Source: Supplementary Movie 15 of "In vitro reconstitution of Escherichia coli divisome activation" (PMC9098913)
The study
The authors put purified E. coli cell division proteins on glass-supported lipid bilayers, with no cells, and use fluorescence microscopy to compare wild-type FtsA, which anchors FtsZ filaments to the membrane, with the hyperactive mutant FtsA R286W.

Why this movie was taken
To separate membrane exchange from self-interaction, FtsA's membrane-binding helix was replaced by a His-tag that holds it permanently on Tris-NTA lipids. This movie shows the mutant version, R286W-His6; a companion movie shows the wild type. Five columns: 0.6, 0.8, 1.0, 1.5 and 2.0% Tris-NTA lipids, left to right, which sets how much FtsA can be attached. Top row, grey: Alexa488-FtsZ (1.25 µM). Bottom row, cyan: Cy5-FtsA R286W-His6, same column. TIRF time-lapse, acquired at 2 s per frame; printed clock 00:00 to 08:40 min. FtsZ was added after FtsA was attached; whether 00:00 is the moment of addition is not stated. Scale bars 5 µm.

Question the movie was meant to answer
How are FtsZ and permanently attached FtsA R286W arranged on the membrane over time, and does this depend on Tris-NTA density?

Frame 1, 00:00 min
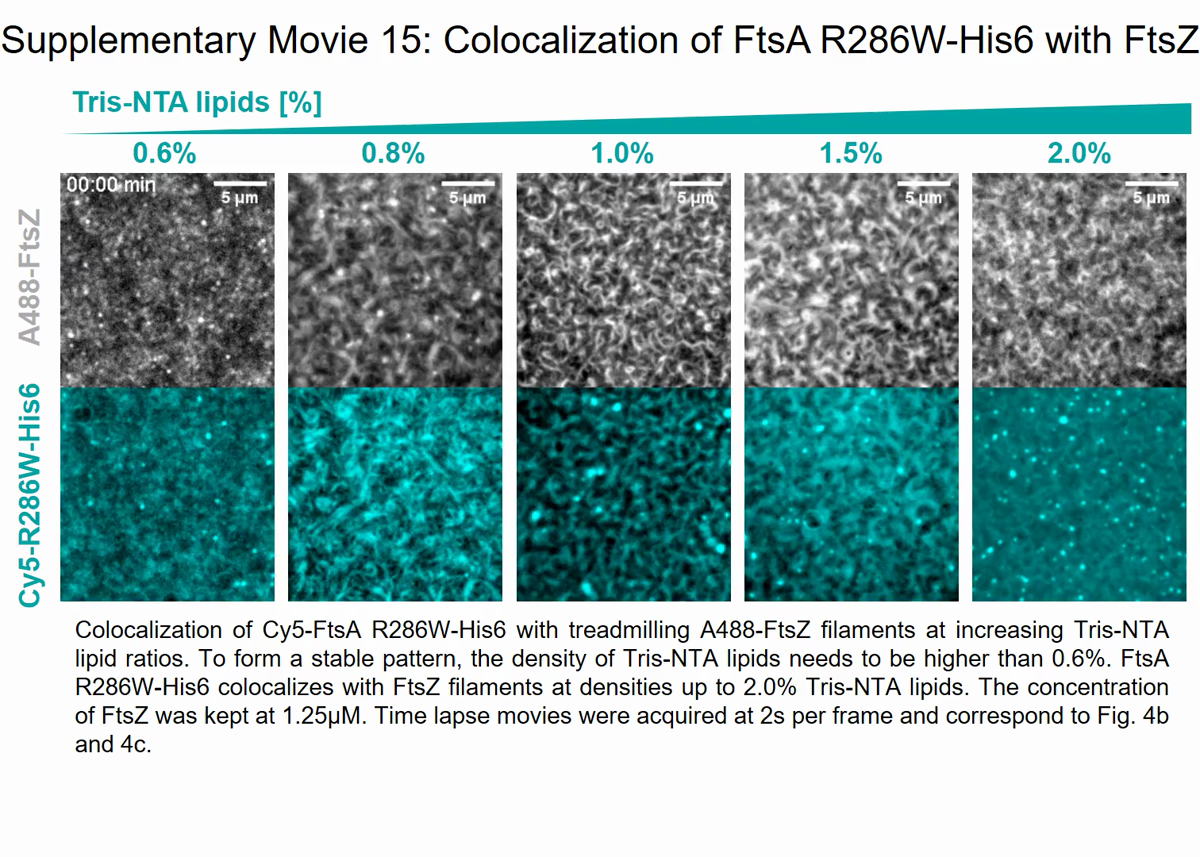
FtsZ is a tubulin-like GTPase whose filaments treadmill, adding subunits at one end and losing them at the other. FtsZ cannot bind membrane itself, so the actin-like FtsA tethers it through FtsZ's C-terminal tail. FtsA normally binds lipids reversibly through an amphipathic helix, and R286W is thought to weaken its self-interaction (PMC5832921). Here a His-tag holds the mutant on Tris-NTA lipids, largely removing membrane exchange as a variable. The experiment asks whether the mutant can still follow FtsZ filaments as anchor density rises.

FtsZ has already assembled wherever anchors suffice, so this is not an empty starting membrane. At 0.6% FtsZ forms mostly speckles and faint mottling, probably because too few tethers hold filaments down. At 0.8% it forms loose, blurred bundles, at 1.0% a dense mesh of short curved filaments, and at 1.5% broader arcs and some small rings; at 2.0% the mesh is crowded and lower in contrast. FtsA R286W already carries FtsZ's pattern in every column: with the two panels registered (at 0.8% they show the field displaced by about 4 µm), their fine textures correlate at about 0.7-0.8. What differs is depth. The pattern modulates FtsA by roughly 16-32% from 0.6 to 1.5%, but by only about 8% at 2.0%, where FtsA looks nearly uniform apart from puncta, perhaps aggregates; tethers in excess of FtsZ binding sites probably form an even background. One frame cannot show treadmilling, and brightness may not be comparable between columns.

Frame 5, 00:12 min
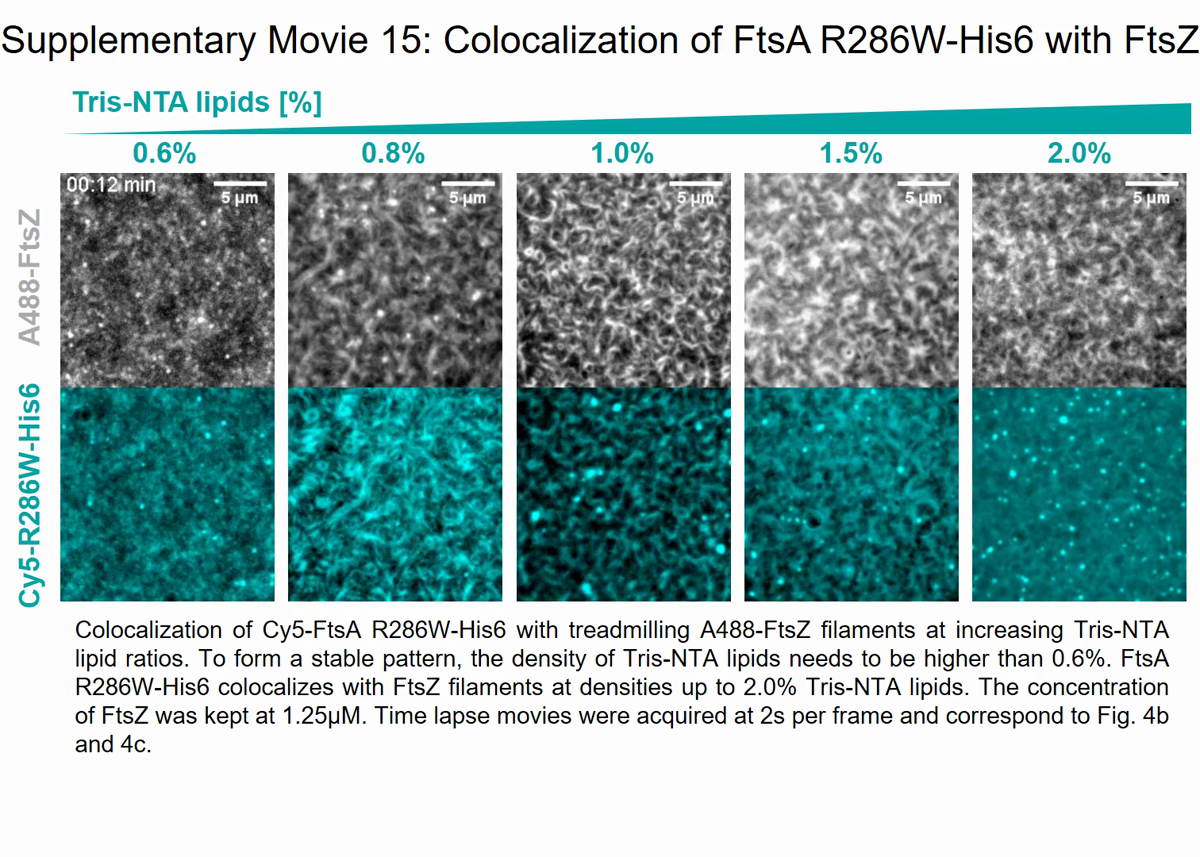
FtsZ filaments are turning over within a pattern that keeps its overall form. At 1.0% individual arcs change shape and connections over these 12 s while mesh density stays similar. Treadmilling would do this: in related reconstitutions it runs at tens of nanometres per second, so a filament end would move only about half a micrometre here. These frames do not resolve the direction of subunit flow, so sliding or bending could contribute.

At 1.5% FtsA R286W shows thin curved strands more clearly against its background, and it still outlines the larger FtsZ ring, so tethers gather under filaments despite their lasting lipid attachment. Lateral diffusion of FtsA with its lipid anchors probably allows this. FtsZ signal there also rises into a haze, from added filaments or a focus shift.

Most FtsA puncta stay put, supporting immobile aggregates. FtsZ at 0.6% remains speckled, and FtsA at 2.0% remains nearly uniform.

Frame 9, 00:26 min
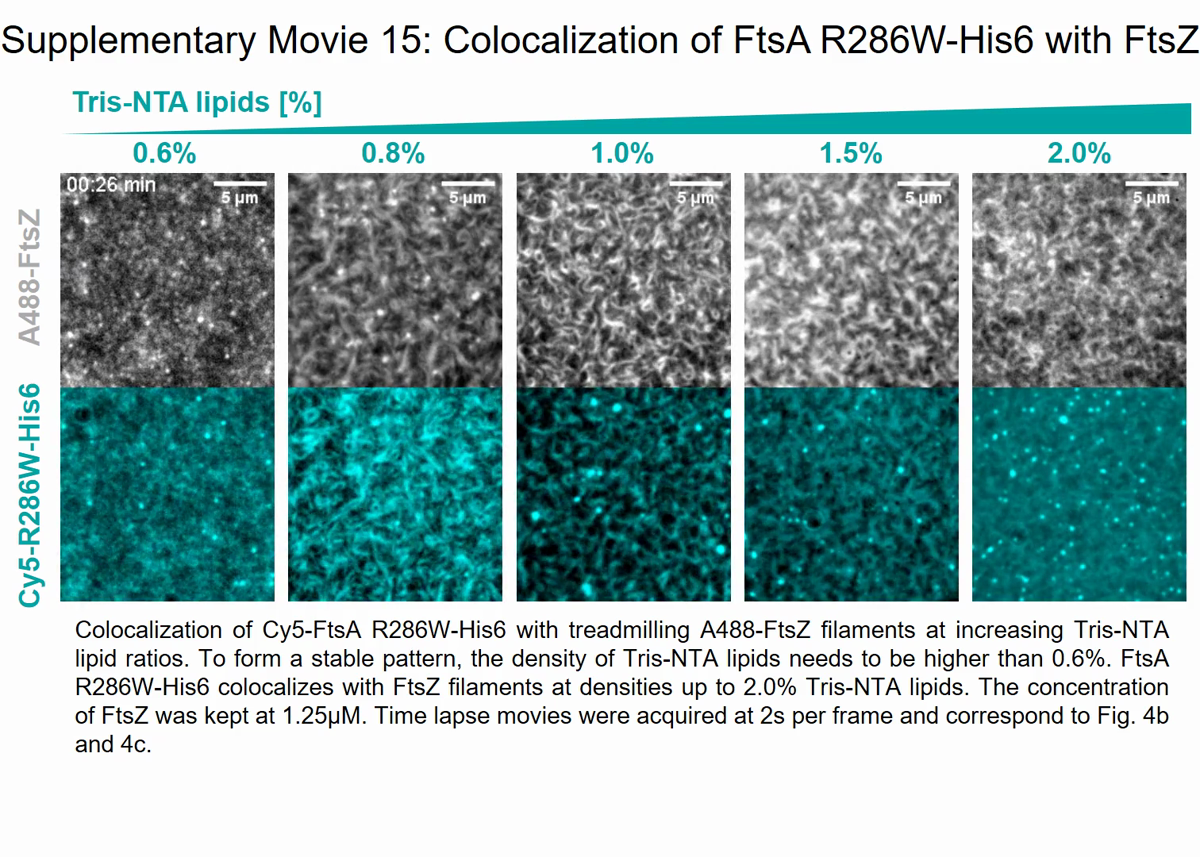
FtsZ filaments at 1.0% are reorganising as well as turning over: the tightly curled arcs of 12 s ago gradually give way to a mesh with more long, gently curved strands and fewer small loops. Filaments that lengthen, or meet and align side by side, would straighten the mesh this way, though these frames cannot tell the two apart.

FtsA R286W takes on the same finer, stretched texture there, so the tethers have regrouped under the new filament paths within about 14 s. Its bright puncta stay fixed while the strands around them change, which rules out simple drift of the field and fits a mobile FtsA pool alongside stuck aggregates.

At 1.5% turnover leaves some structures standing: a small FtsZ ring persists throughout, perhaps because filaments treadmill around a closed path. FtsA's diffuse signal falls by about a fifth there while its puncta stand out more and its strands keep matching FtsZ. Bleaching should dim the puncta too, so a loss of out-of-focus or unbound FtsA, or a focus change, is likelier. FtsZ at 0.6% still forms no network, and FtsA at 2.0% carries the FtsZ mesh only as a faint modulation.

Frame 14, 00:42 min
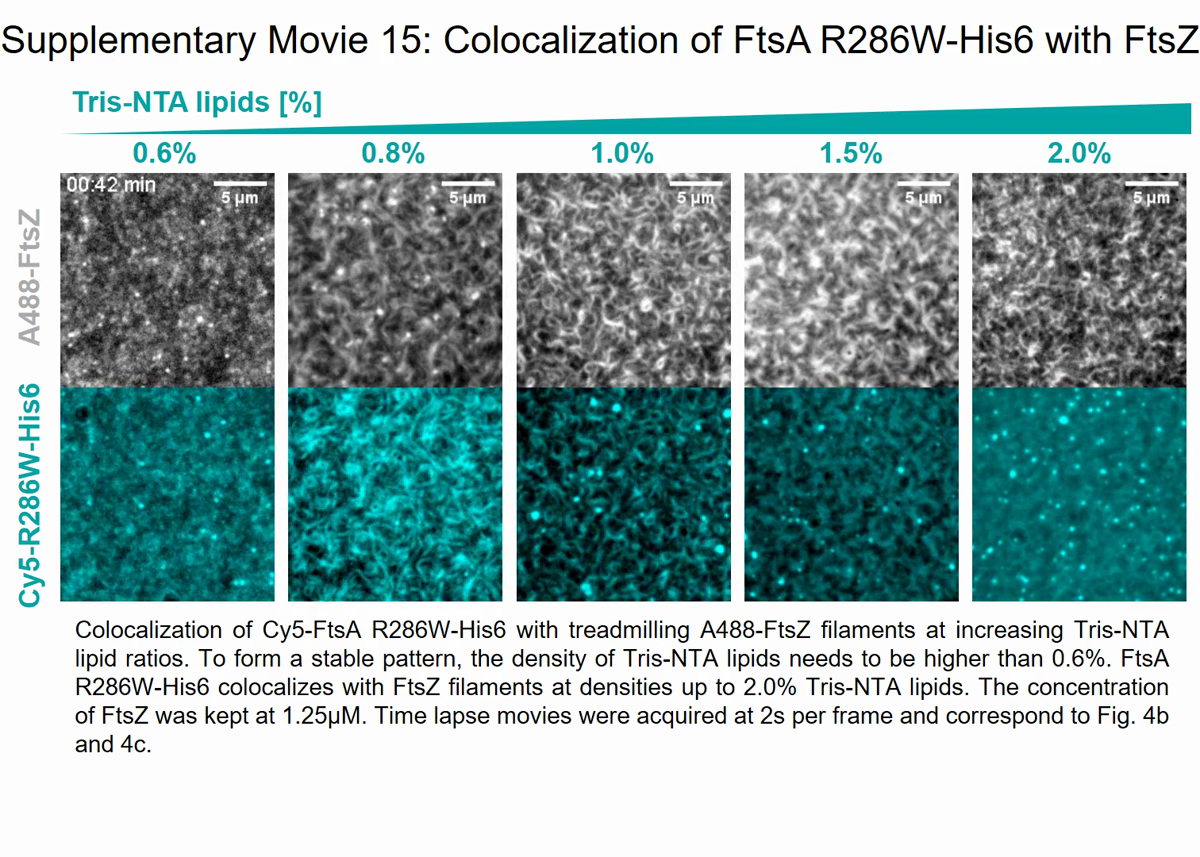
FtsZ at 2.0% keeps its crowded mesh, although the strands briefly stand out more sharply. Over about 10 s to 00:42 the haze between them drops by roughly a tenth and strand contrast rises by about a sixth, while the strands themselves keep their places apart from their usual turnover. The FtsA puncta in the same column blur slightly at the same moment, so a small focus shift that removes out-of-plane FtsZ signal explains this better than filaments sorting into bundles.

FtsA R286W there looks nearly uniform, yet its faint texture follows the FtsZ mesh as closely as before. This fits the earlier guess that excess anchors dilute the fraction bound under filaments without stopping it from binding.

At 1.5% FtsA's diffuse signal falls further, leaving its strands and puncta clearer. At 1.0% the FtsZ mesh keeps remodelling into finer strands, and a small bright ring now stands out, perhaps a filament bundle curling closed; FtsA still forms a matching network. FtsZ at 0.6% remains speckled, without a network.

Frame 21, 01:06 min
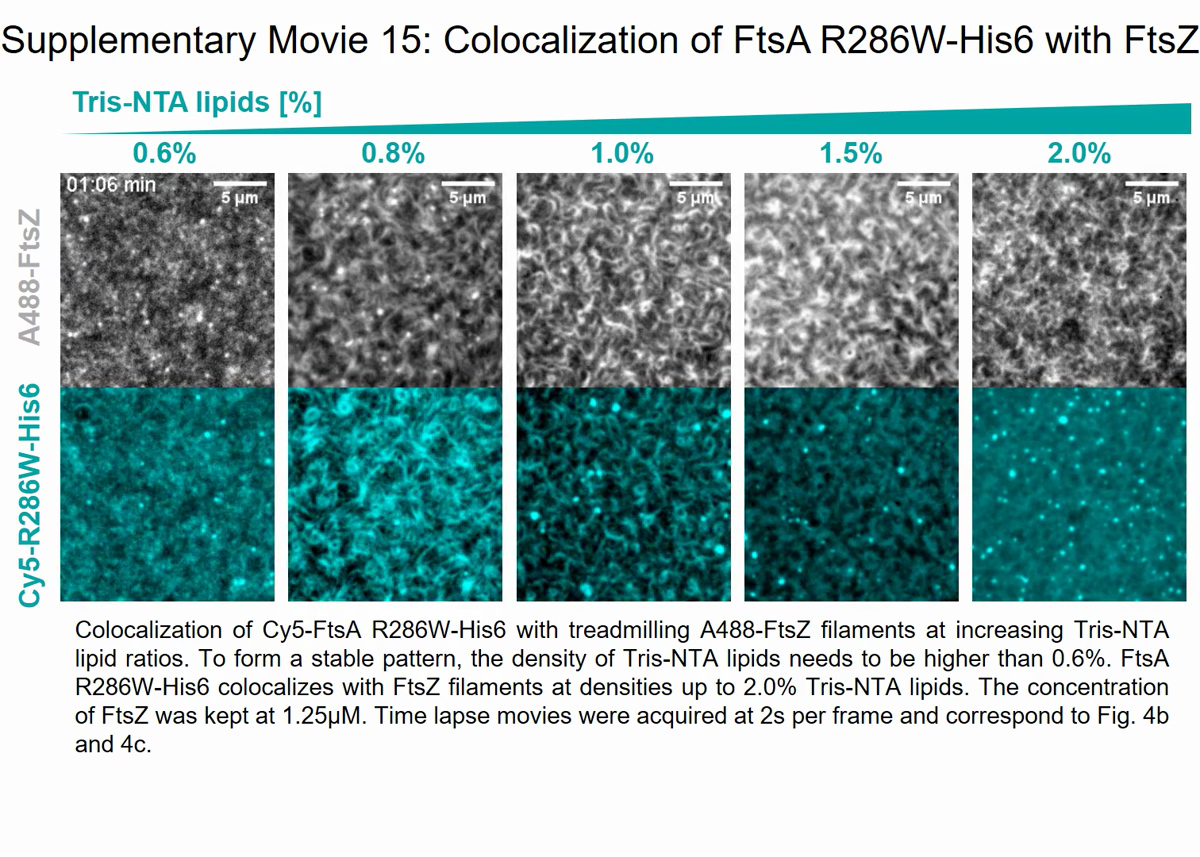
FtsZ and FtsA R286W are now remodelling together at a steady pace. At 0.8% FtsA strands bend, break and reconnect over these 24 s, yet the density of the network barely changes. Its strands look sharper than the FtsZ ones, so part of the FtsZ blur noted earlier is probably focus or out-of-plane signal rather than loose bundling. The dark gaps between strands suggest that, with few anchors, filaments collect most of the available tethers.

At 0.6% FtsZ stays speckled and FtsA finely mottled in step with it, but neither builds strands, although anchor density is only slightly lower. Such a sharp threshold would fit avidity: each FtsZ–FtsA contact is weak, so a filament probably needs several tethers along its length to stay down.

At 1.0% the small bright FtsZ ring no longer stands out, so it was probably a transient curl. At 2.0% the haze partly returns and the FtsZ mesh loses some of its brief extra contrast, as a passing focus change would. FtsA at 1.5% fades only a little further, and its fall is levelling off while its puncta grow clearer, which is unlike steady bleaching.

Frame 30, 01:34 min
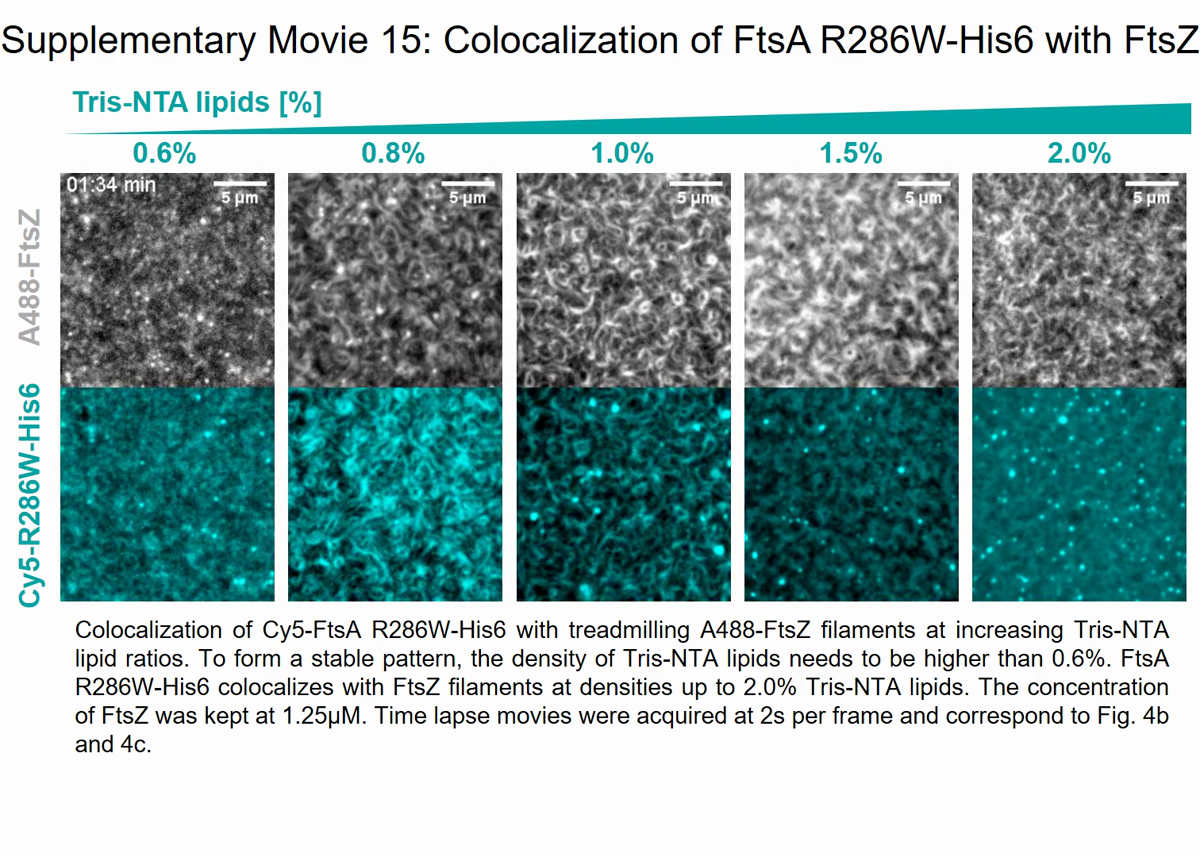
FtsZ filaments at 1.0% are curling up again: the mesh now holds more hooks and small closed rings than 28 s ago, so the straightening noted at 00:26 was not a lasting trend. FtsZ filaments are intrinsically curved and, in related reconstitutions, treadmill into rotating rings; that probably happens here, though these frames do not show rotation. FtsA R286W keeps a curved network there, so its tethers still follow the changing filament paths.

At 0.8% FtsA strands gradually fill in the dark gaps, making the network more even, while FtsZ strands and small loops become easier to see above them. Filaments may be spreading over more of the membrane and drawing tethers with them, although slightly better FtsZ focus could contribute.

At 1.5% FtsZ also forms a few small rings amid its haze. FtsZ at 2.0% remains a mesh of short curves over nearly uniform FtsA, and at 0.6% it is still speckled, so the tether threshold persists.

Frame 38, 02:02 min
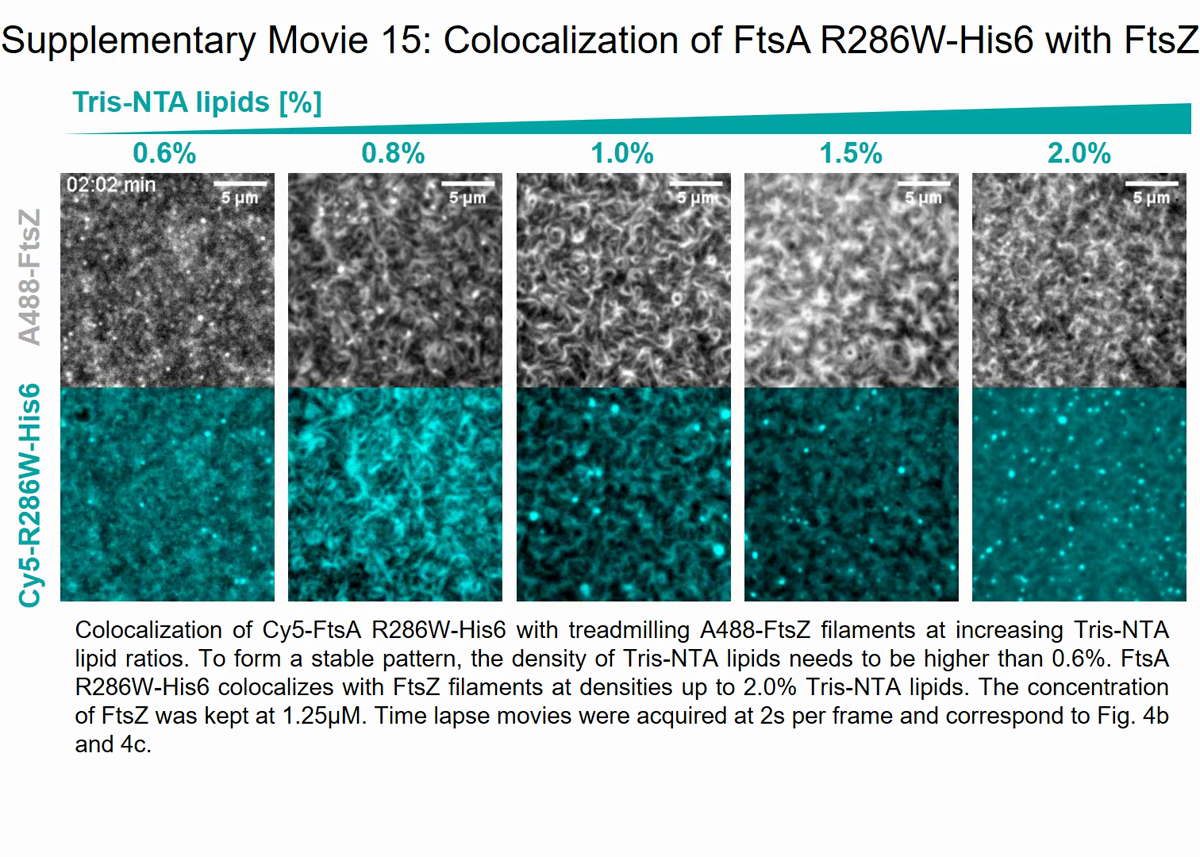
FtsA R286W at 0.8% is gathering from an evenly spread network into thicker strands. Over these 28 s one long tract becomes steadily more prominent through the middle of the field, while finer loops around it keep changing. FtsZ carries the same tract once the two panels, which show displaced fields, are lined up. Neighbouring filaments probably align and bundle, and their combined FtsZ tails hold more of the limited FtsA. The evening-out seen at 01:34 was therefore temporary, and this network alternates between spreading and bundling.

At 1.0% FtsZ stays curled, exchanging hooks and small loops at similar density, which suggests that turnover is near balance. FtsA there still forms a network, although slight defocus softens it.

At 1.5% a small FtsZ ring keeps its place while strands around it rearrange, again fitting a closed path that outlasts open filaments. At 0.6% FtsZ remains speckled over finely mottled FtsA, so contacts form but still fail to build a stable network. At 2.0% FtsA follows the FtsZ mesh only faintly.

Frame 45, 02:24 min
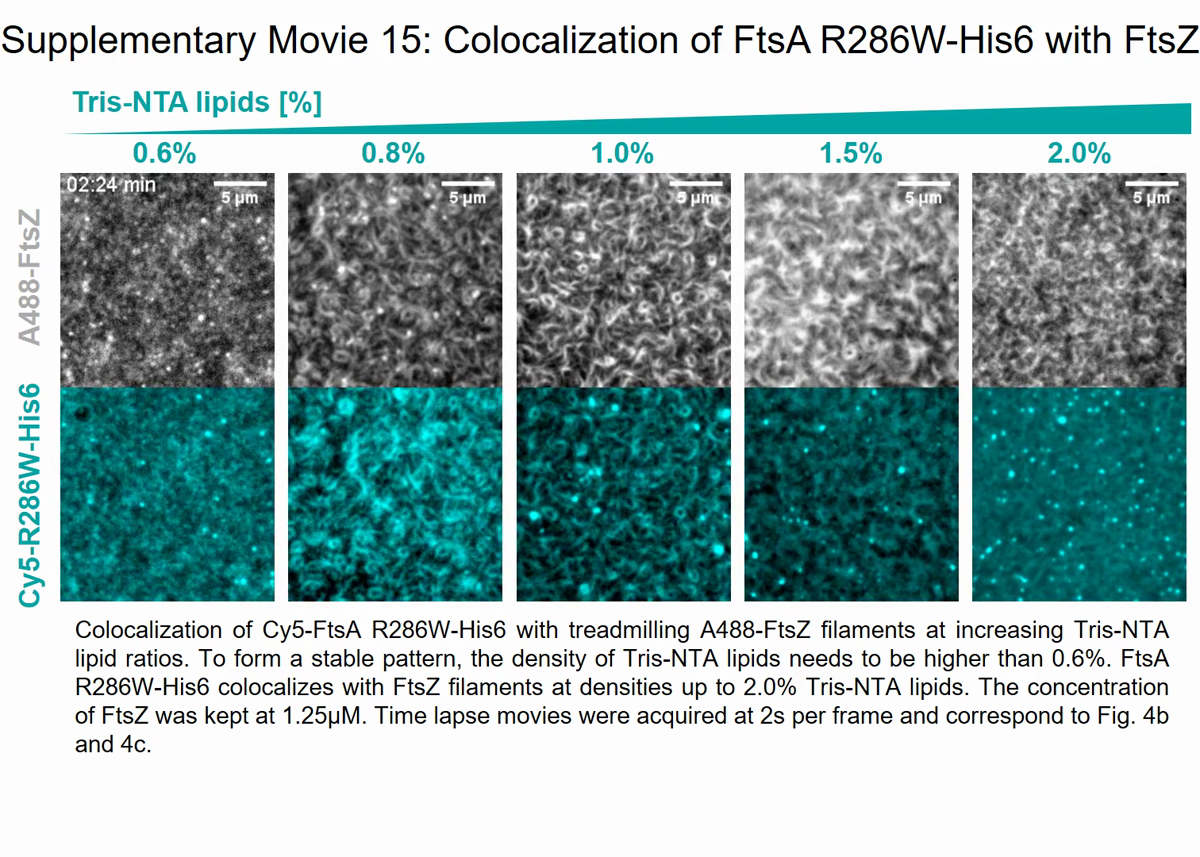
FtsA R286W at 0.8% is loosening its thick tract again. Over these 22 s the tract frays into shorter curved strands and small loops, though part of it remains. Bundles here are therefore temporary: as treadmilling FtsZ filaments dissolve or separate, their tethers probably diffuse to neighbouring filaments, so remodelling needs no FtsA to leave the membrane. FtsZ frays along the same tract while keeping a similar density of strands and loops, which suggests redistribution rather than net loss.

At 1.0% FtsA hooks and loops look crisper, much like the curled FtsZ mesh, supporting defocus as the cause of its earlier softness. A small FtsZ ring keeps its place there while open strands around it change, as does one at 1.5%, so closed paths may persist longer at both densities.

FtsA at 2.0% looks nearly uniform to the eye, yet with its puncta set aside its faint texture still correlates with the FtsZ mesh at about 0.7. This agrees with the colocalisation the authors report up to this density. FtsZ at 0.6% remains speckled.

